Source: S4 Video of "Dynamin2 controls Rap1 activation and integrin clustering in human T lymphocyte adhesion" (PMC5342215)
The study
The authors ask whether the large GTPase dynamin2, best known for its role in endocytosis, has a part in integrin-dependent adhesion and migration of human lymphocytes. They use chemical inhibitors and RNAi, mainly in primary resting CD4+ T cells from blood donors.

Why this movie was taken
It is part of the two-dimensional migration assays. Cells were seeded in HBSS in channel slides coated with the integrin ligand VCAM-1-Fc. Four panels: left column, DMSO (solvent control); right column, 80 µM dynasore, a small-molecule inhibitor of dynamin GTPase activity, given before and during filming. Top row, unstimulated; bottom row, 1 µg/ml of the chemokine CXCL12 added uniformly (no gradient). Phase contrast, 10x objective, no fluorescent marker. Each panel has a corner inset at higher magnification. Images every 15 s for about 30 min; the printed clock runs from 00:00 to 29:30 min in the frames used. Scale bars 100 µm (main panels) and 50 µm (apparently for the insets).

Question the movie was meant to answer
How do the shape and movement of T cells on VCAM-1 compare with and without dynasore, and with and without CXCL12?

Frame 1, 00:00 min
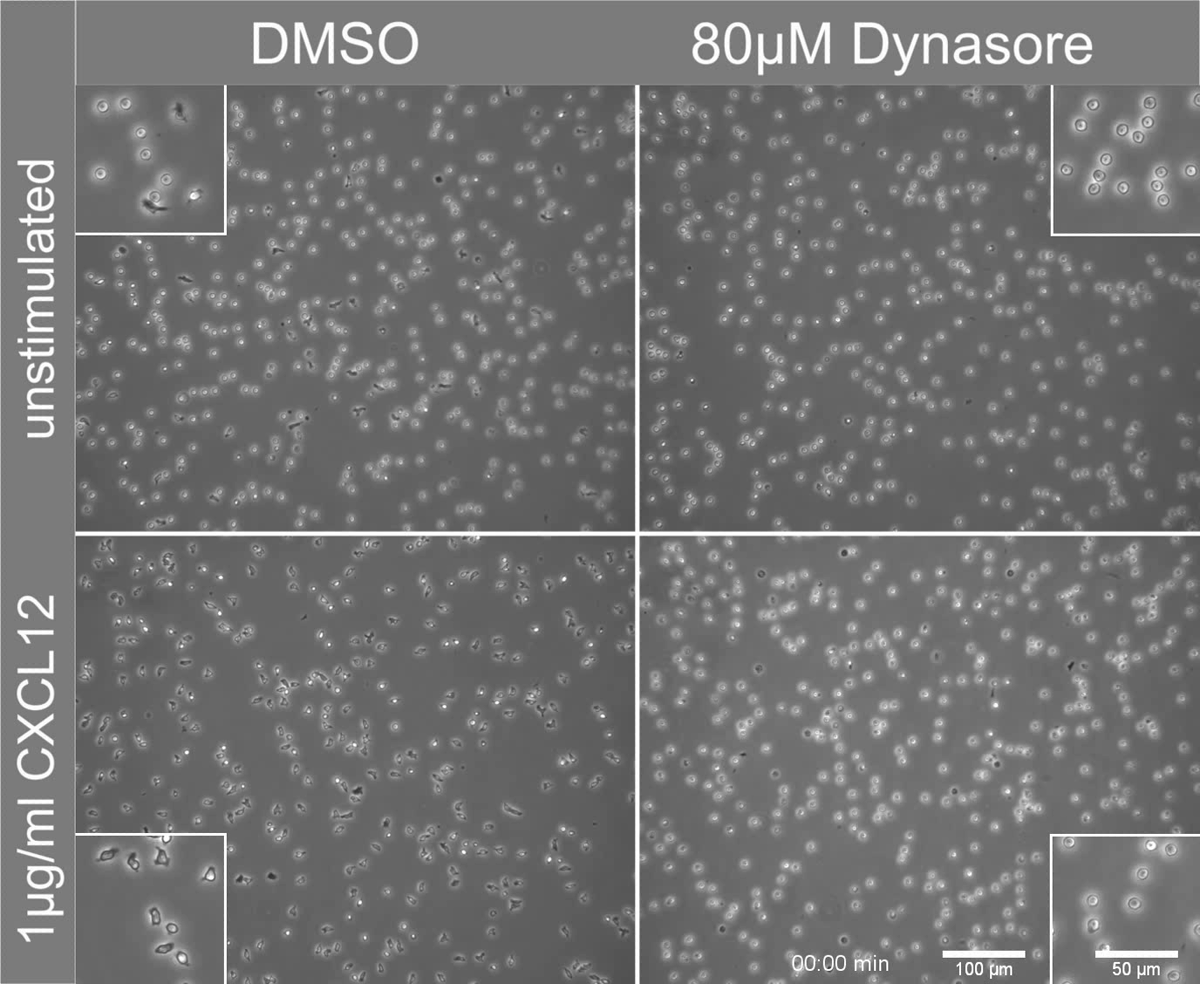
These are resting human CD4+ T cells on VCAM-1, the ligand for their integrin VLA-4 (α4β1). From other work, CXCL12 acts through CXCR4 and Gi to raise integrin affinity (Rap1, talin) and drive Rac-dependent actin assembly, so a spherical lymphocyte polarises into a protruding front and a myosin-contracted rear, the uropod. Crawling then requires adhesions to form in front and release behind. Dynamin2 severs endocytic vesicles and also interacts with actin regulators, so it could affect integrin traffic, protrusion or both. Dynasore tests this need, though it has targets besides dynamin. Because CXCL12 is uniform, the assay probes undirected motility.

The conditions already differ at clock zero. In DMSO alone, most cells are round with phase halos, as expected for thick, little-spread cells, while a minority are dark, flattened and elongated, so VCAM-1 alone seems enough for some. With CXCL12, most control cells are angular or elongated, so they had evidently responded before filming began. Dynasore-treated cells are nearly all round, even with CXCL12, suggesting that the block lies at or before polarisation and spreading. Round cells may still be attached, and one frame cannot show who migrates.

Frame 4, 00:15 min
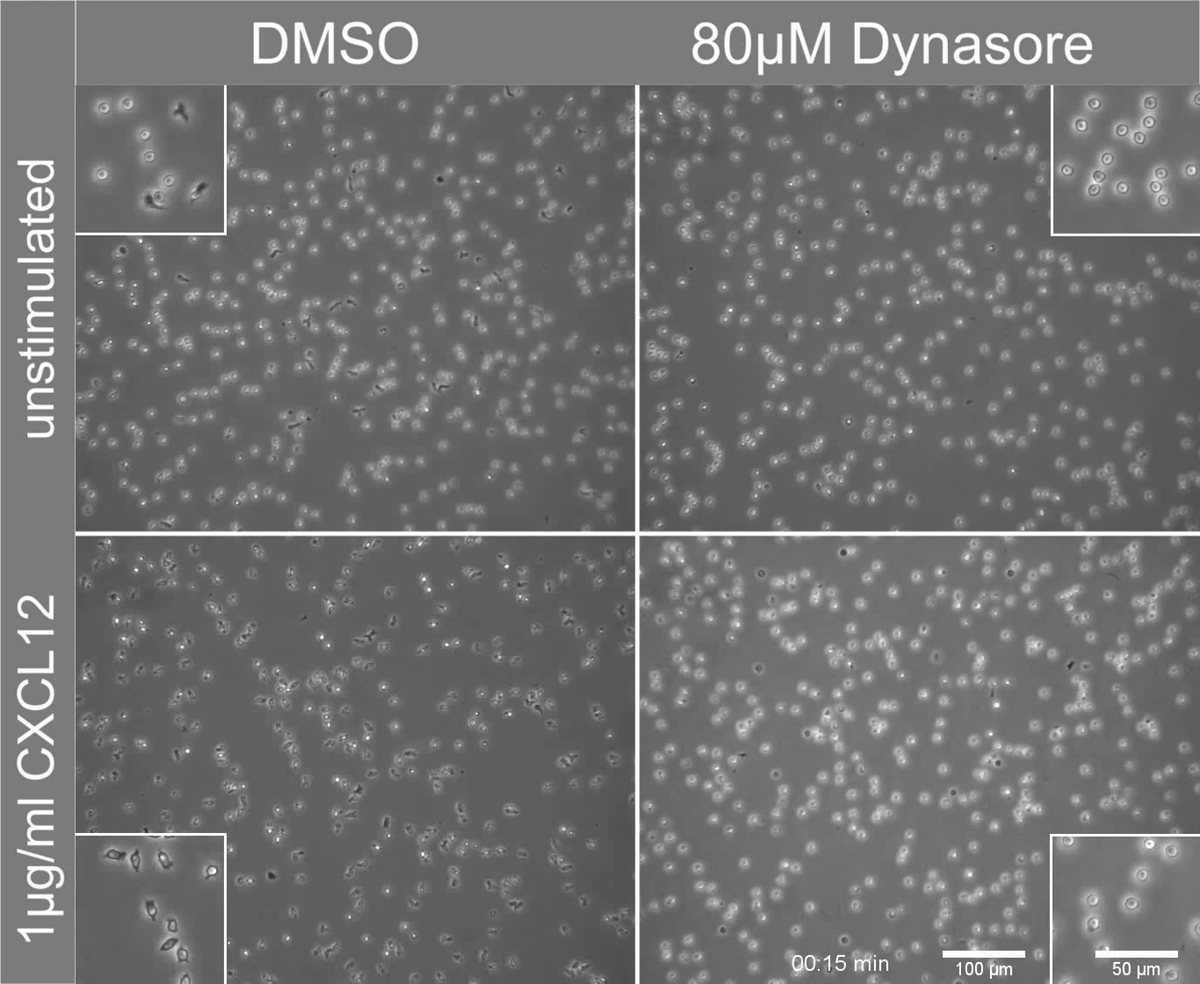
Within 15 s, the CXCL12-treated control cells are already remodelling. In the enlarged group nearly every cell has changed outline: one broad, angular cell has narrowed to an oval, and others are now spindle-shaped or drawn out at one end, while their centres have moved only slightly. Such fast changes fit continual turnover of cortical actin, with protrusion at some edges and myosin-driven retraction at others. This interval is too short to show whether that becomes sustained crawling, or which end leads.

Without chemokine, the round control cells barely change, but the dark minority is active: one partly bright cell has become darker and more elongated, probably by flattening onto VCAM-1. VCAM-1 contact can therefore sustain shape dynamics in a few cells.

Dynasore-treated cells keep their round outlines and nearly their positions, even with CXCL12. The drug thus coincides with a lack of visible shape activity, although these frames cannot distinguish failed chemokine signalling from blocked actin or adhesion responses downstream.

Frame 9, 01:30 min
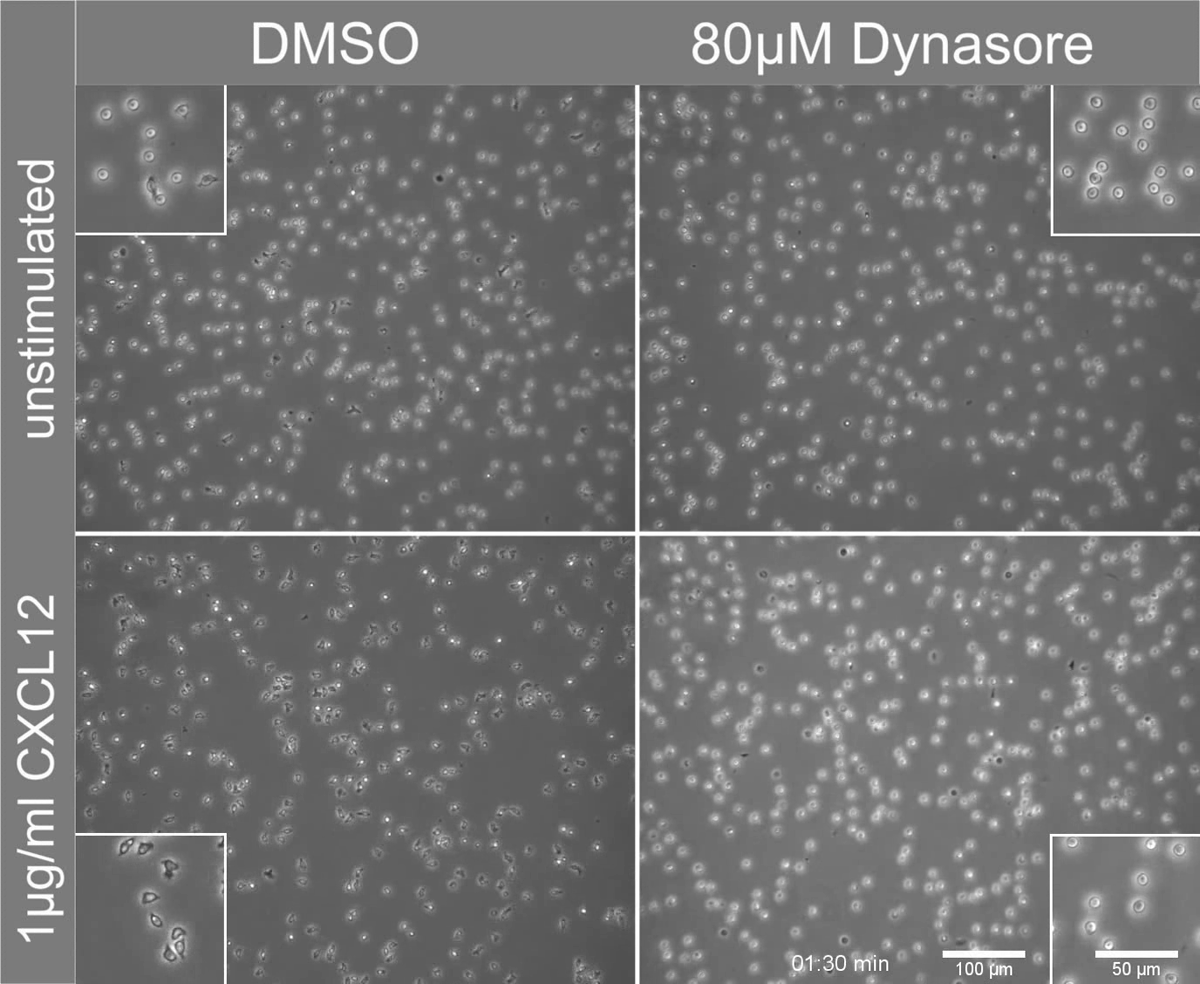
The CXCL12-treated control cells are now shifting position as well as shape, so their actin turnover is beginning to yield displacement. In the enlarged group, the angular cells have rearranged over 75 s, and several at the lower end now sit closer together. Shifts are roughly a cell length or less, and no common direction is obvious, as expected without a gradient. Movement of the cell body implies that some adhesions, probably VLA-4–VCAM-1 bonds, are releasing as others form, but the crowding makes some identities uncertain and persistence is still untested.

Without chemokine, the active control minority shows that spreading is reversible: one dark, flattened cell has regained a brighter, rounder profile, probably by partly retracting, though focus may contribute. Another remains elongated and has shifted slightly, while most neighbours stay round.

Dynasore-treated cells stay round, with only small shifts that could be passive jitter or drift. CXCL12 has still not evoked visible polarisation, which argues against a delay of merely seconds.

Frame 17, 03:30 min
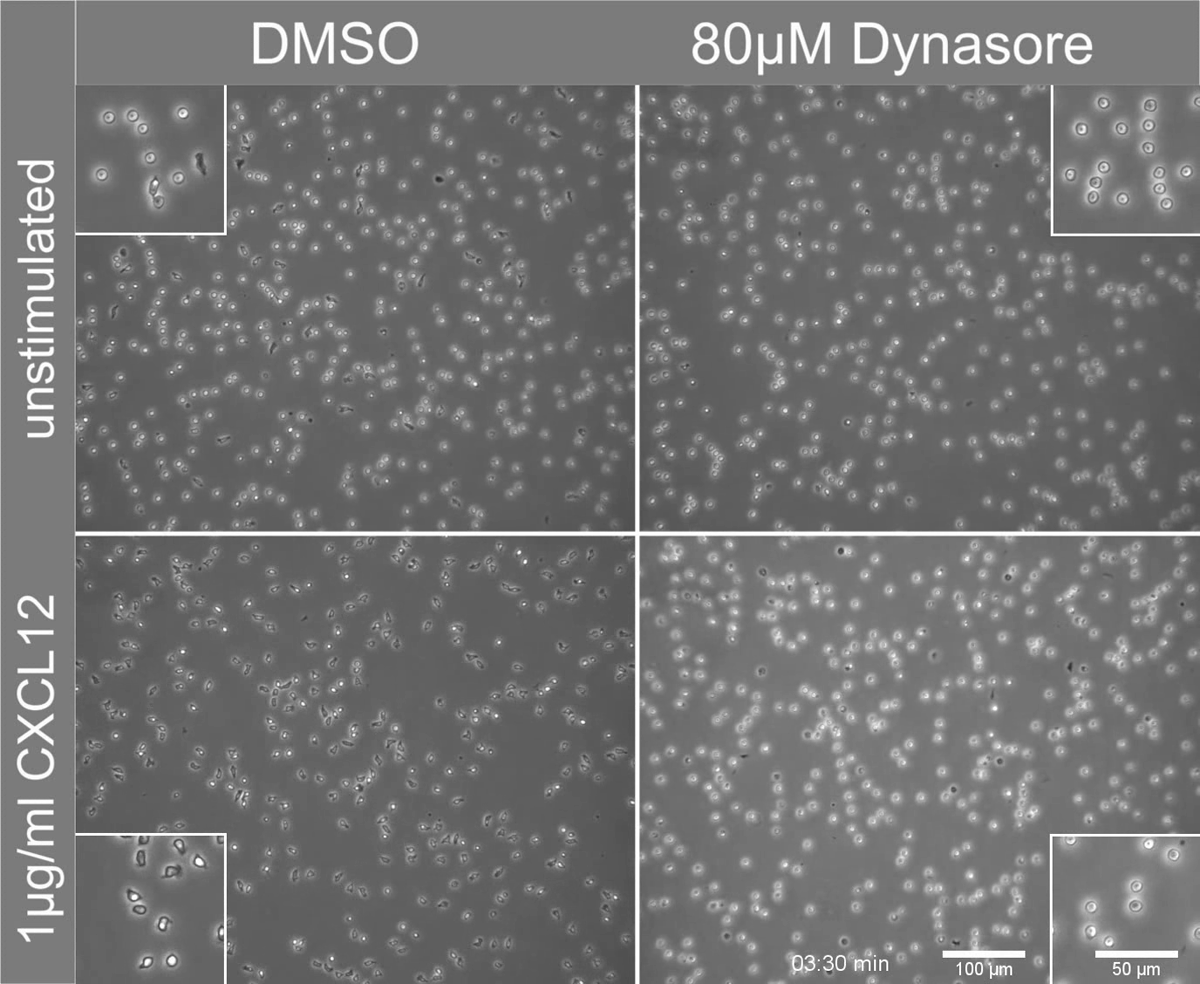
The CXCL12-treated control cells are now coupling their shape cycles to real translocation. In the enlarged group, a cell enters from the side and keeps advancing for more than a minute, covering about one to two cell lengths while staying bright and compact. Its steady course, while neighbours rearrange differently, favours crawling over bulk drift, probably at several micrometres per minute. The crowded cells at the lower end have come apart, so that contact was transient and their adhesions evidently release. Others alternate between dark, angular and brighter, compact forms, consistent with repeated spreading and contraction.

Without chemokine, the control cells move both into and out of the active state. The cell that had begun to draw in finishes doing so: it loses its last dark processes by about 02:45 and is now as round and bright as a resting neighbour, so being flattened on VCAM-1 is not a fixed property of a subset. Meanwhile the elongated cell has flattened further and turned its long axis by roughly a right angle, probably by building a new protrusion and withdrawing an old one.

Dynasore-treated cells remain round and shift only slightly, with or without CXCL12. Small displacements without polarisation look passive, so a minutes-long delay is becoming less likely than a sustained block.

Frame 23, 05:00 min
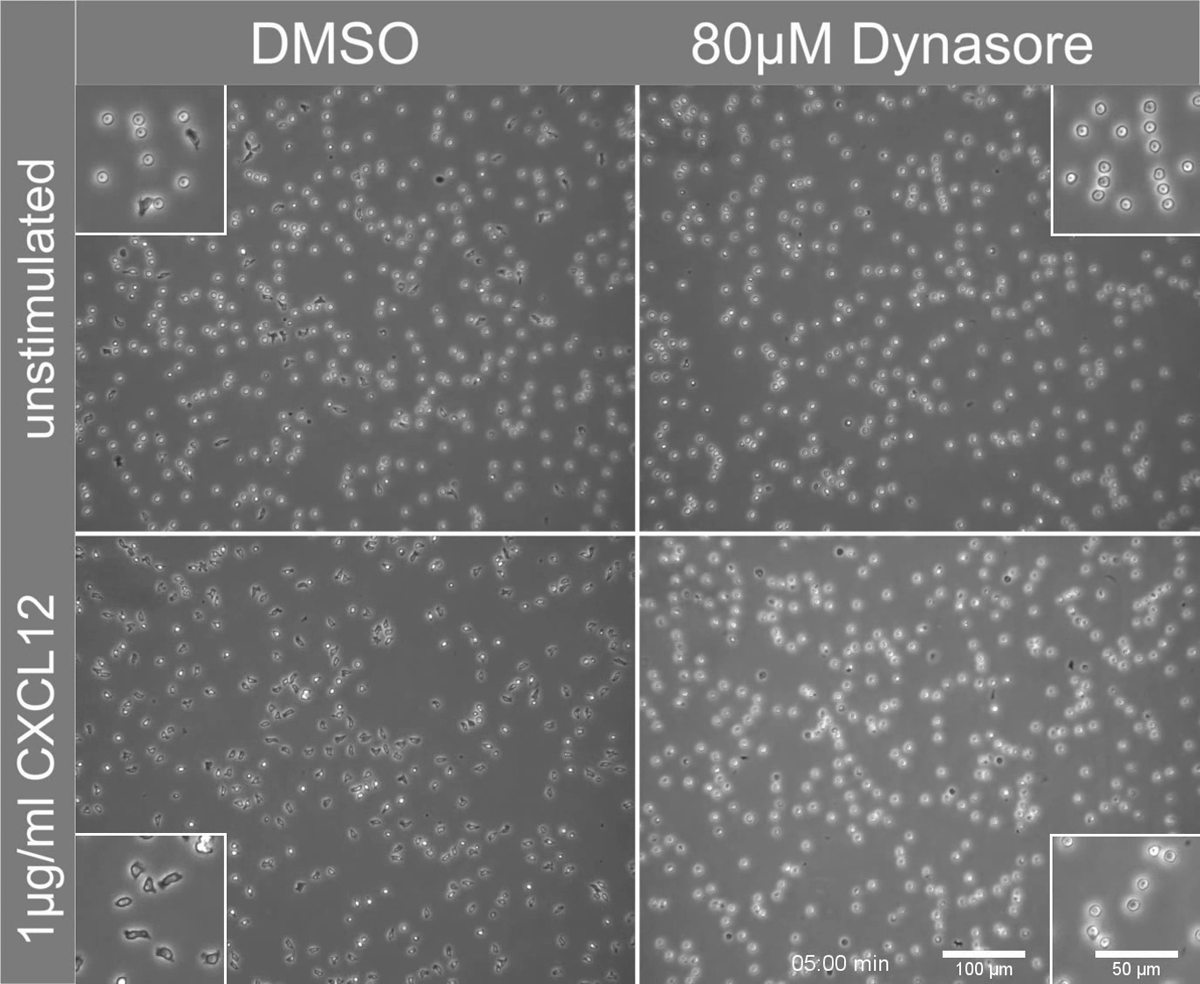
The CXCL12-treated control cells keep crawling and now meet as often as they separate. Several gather gradually into a tight group about 30 µm across while neighbouring ground empties, probably through collisions and brief cell–cell adhesion, since a uniform chemokine gives no target to converge on. In the enlarged group, the compact cells of 90 s ago have become darker, drawn-out or angular, indicating renewed spreading, while others crowd together at its edge.

Without chemokine, the elongated control cell advances roughly 15 µm in 90 s, about 10 µm/min, as its round neighbours barely shift. That selective, steady displacement is crawling rather than drift, so VCAM-1 alone can support migration in at least some cells. A second cell flattens again after a more compact phase, so its spreading is cyclical.

Dynasore-treated cells stay round with or without CXCL12, shifting only a few micrometres in differing directions. Five minutes without polarisation strengthens the case for a sustained block, at a step still unresolved.

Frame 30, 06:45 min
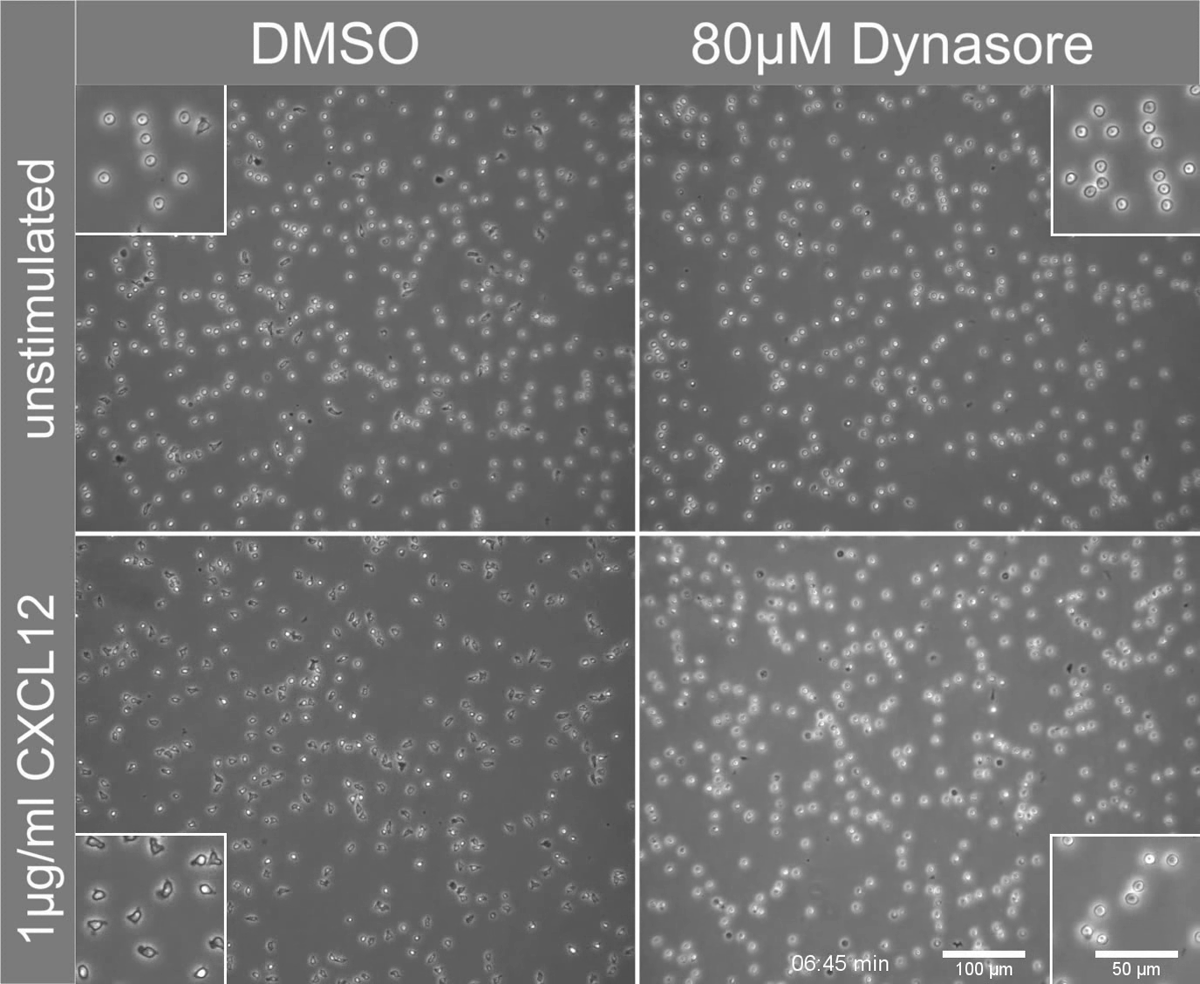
The CXCL12-treated control cells are dispersing from the tight group they had formed, which supports brief contact rather than lasting aggregation. Over roughly a minute the group loosens into a string and its members move apart, while other cells crowd together elsewhere. In the enlarged group, the crowded cells at its edge also separate, and several cells now have a bright, thick body with a dark, tapered or angular end. That asymmetry suggests front–rear polarity, though phase contrast alone cannot tell a thin leading edge from a uropod.

Without chemokine, one dark control cell stretches out and crawls out of the enlarged area, leaving its former round neighbour almost in place. The other active cell, after its climb, becomes more compact beside the cell that rounded up earlier. Motility therefore remains selective on VCAM-1 alone.

Nearly all dynasore-treated cells stay round, with or without CXCL12, and some neighbours change spacing by about 5 µm without changing shape, so loosely held cells jostling is likelier than crawling. One unstimulated drugged cell is an exception: by 06:00 a small dark, rounded lobe stands out from it, perhaps a bleb or blunt protrusion. The cell does not travel, so the drug may leave some capacity to push out membrane without the polarity needed to crawl.

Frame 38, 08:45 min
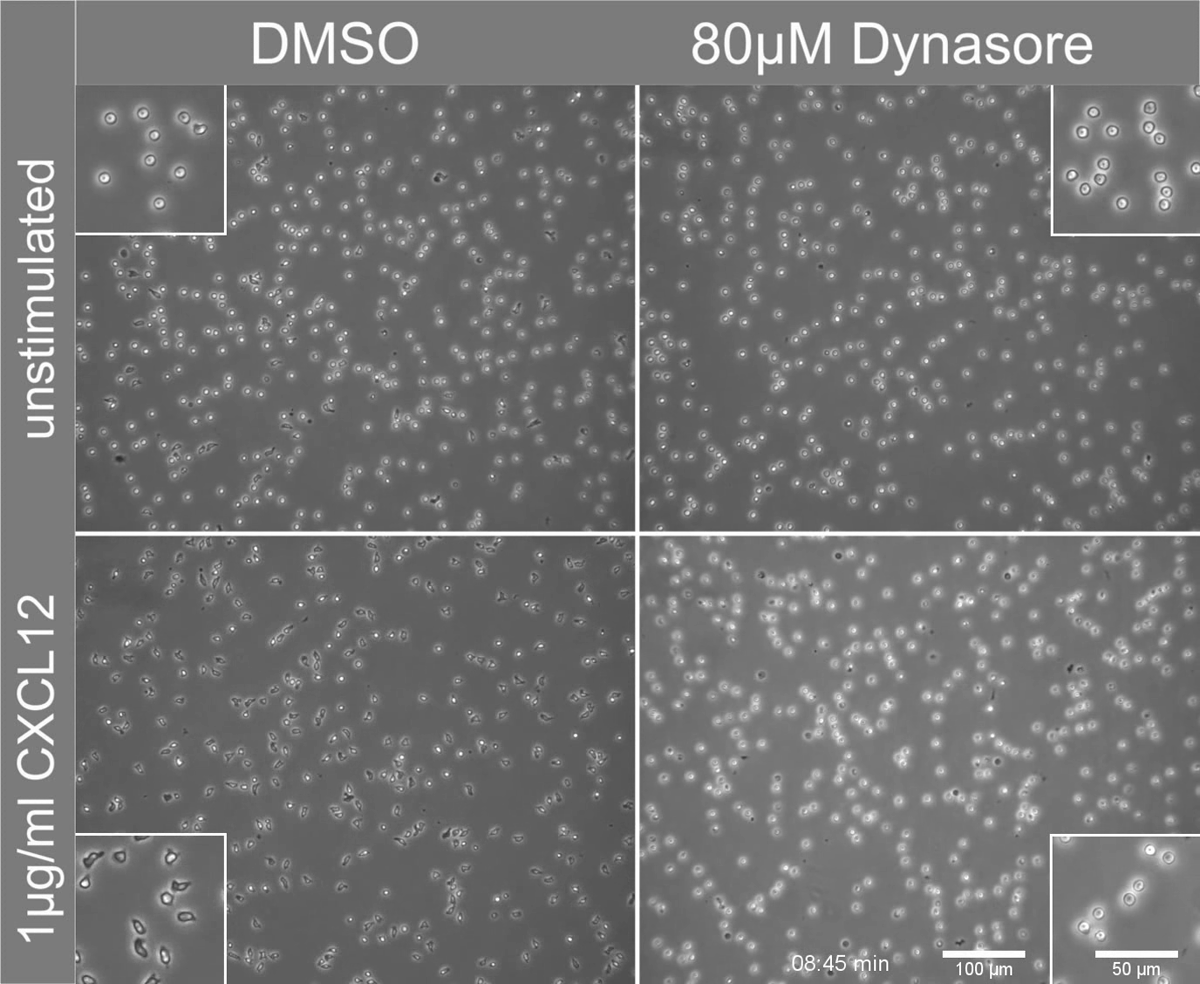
The CXCL12-treated control cells are repeatedly reorganising their neighbourhood, as expected from sustained but undirected crawling. In the enlarged group, one side that held several cells empties over two minutes while others gather below and near the opposite edge. The cells of the earlier string draw together again briefly and then part, while a neighbouring crowd stretches into a chain roughly 100 µm long that breaks into pairs and singles. Most remain dark-rimmed and oval or tapered, so polarity probably persists while actin and VLA-4 contacts turn over.

Without chemokine, the enlarged control cell that had crawled earlier retracts into a smaller, brighter profile beside its round neighbour, moving only about 4 µm. Its retraction probably ends a bout of migration. One round control cell also shifts about 5 µm without changing shape. Small displacements are therefore not specific to the drug, and shape is the better criterion for crawling.

Nearly all dynasore-treated cells stay round with or without CXCL12, their shifts again only a few micrometres; the one unstimulated cell with a dark lobe keeps it and stays in place. Softer focus in the CXCL12 panel could hide fine protrusions, but not the broad spreading seen in controls.

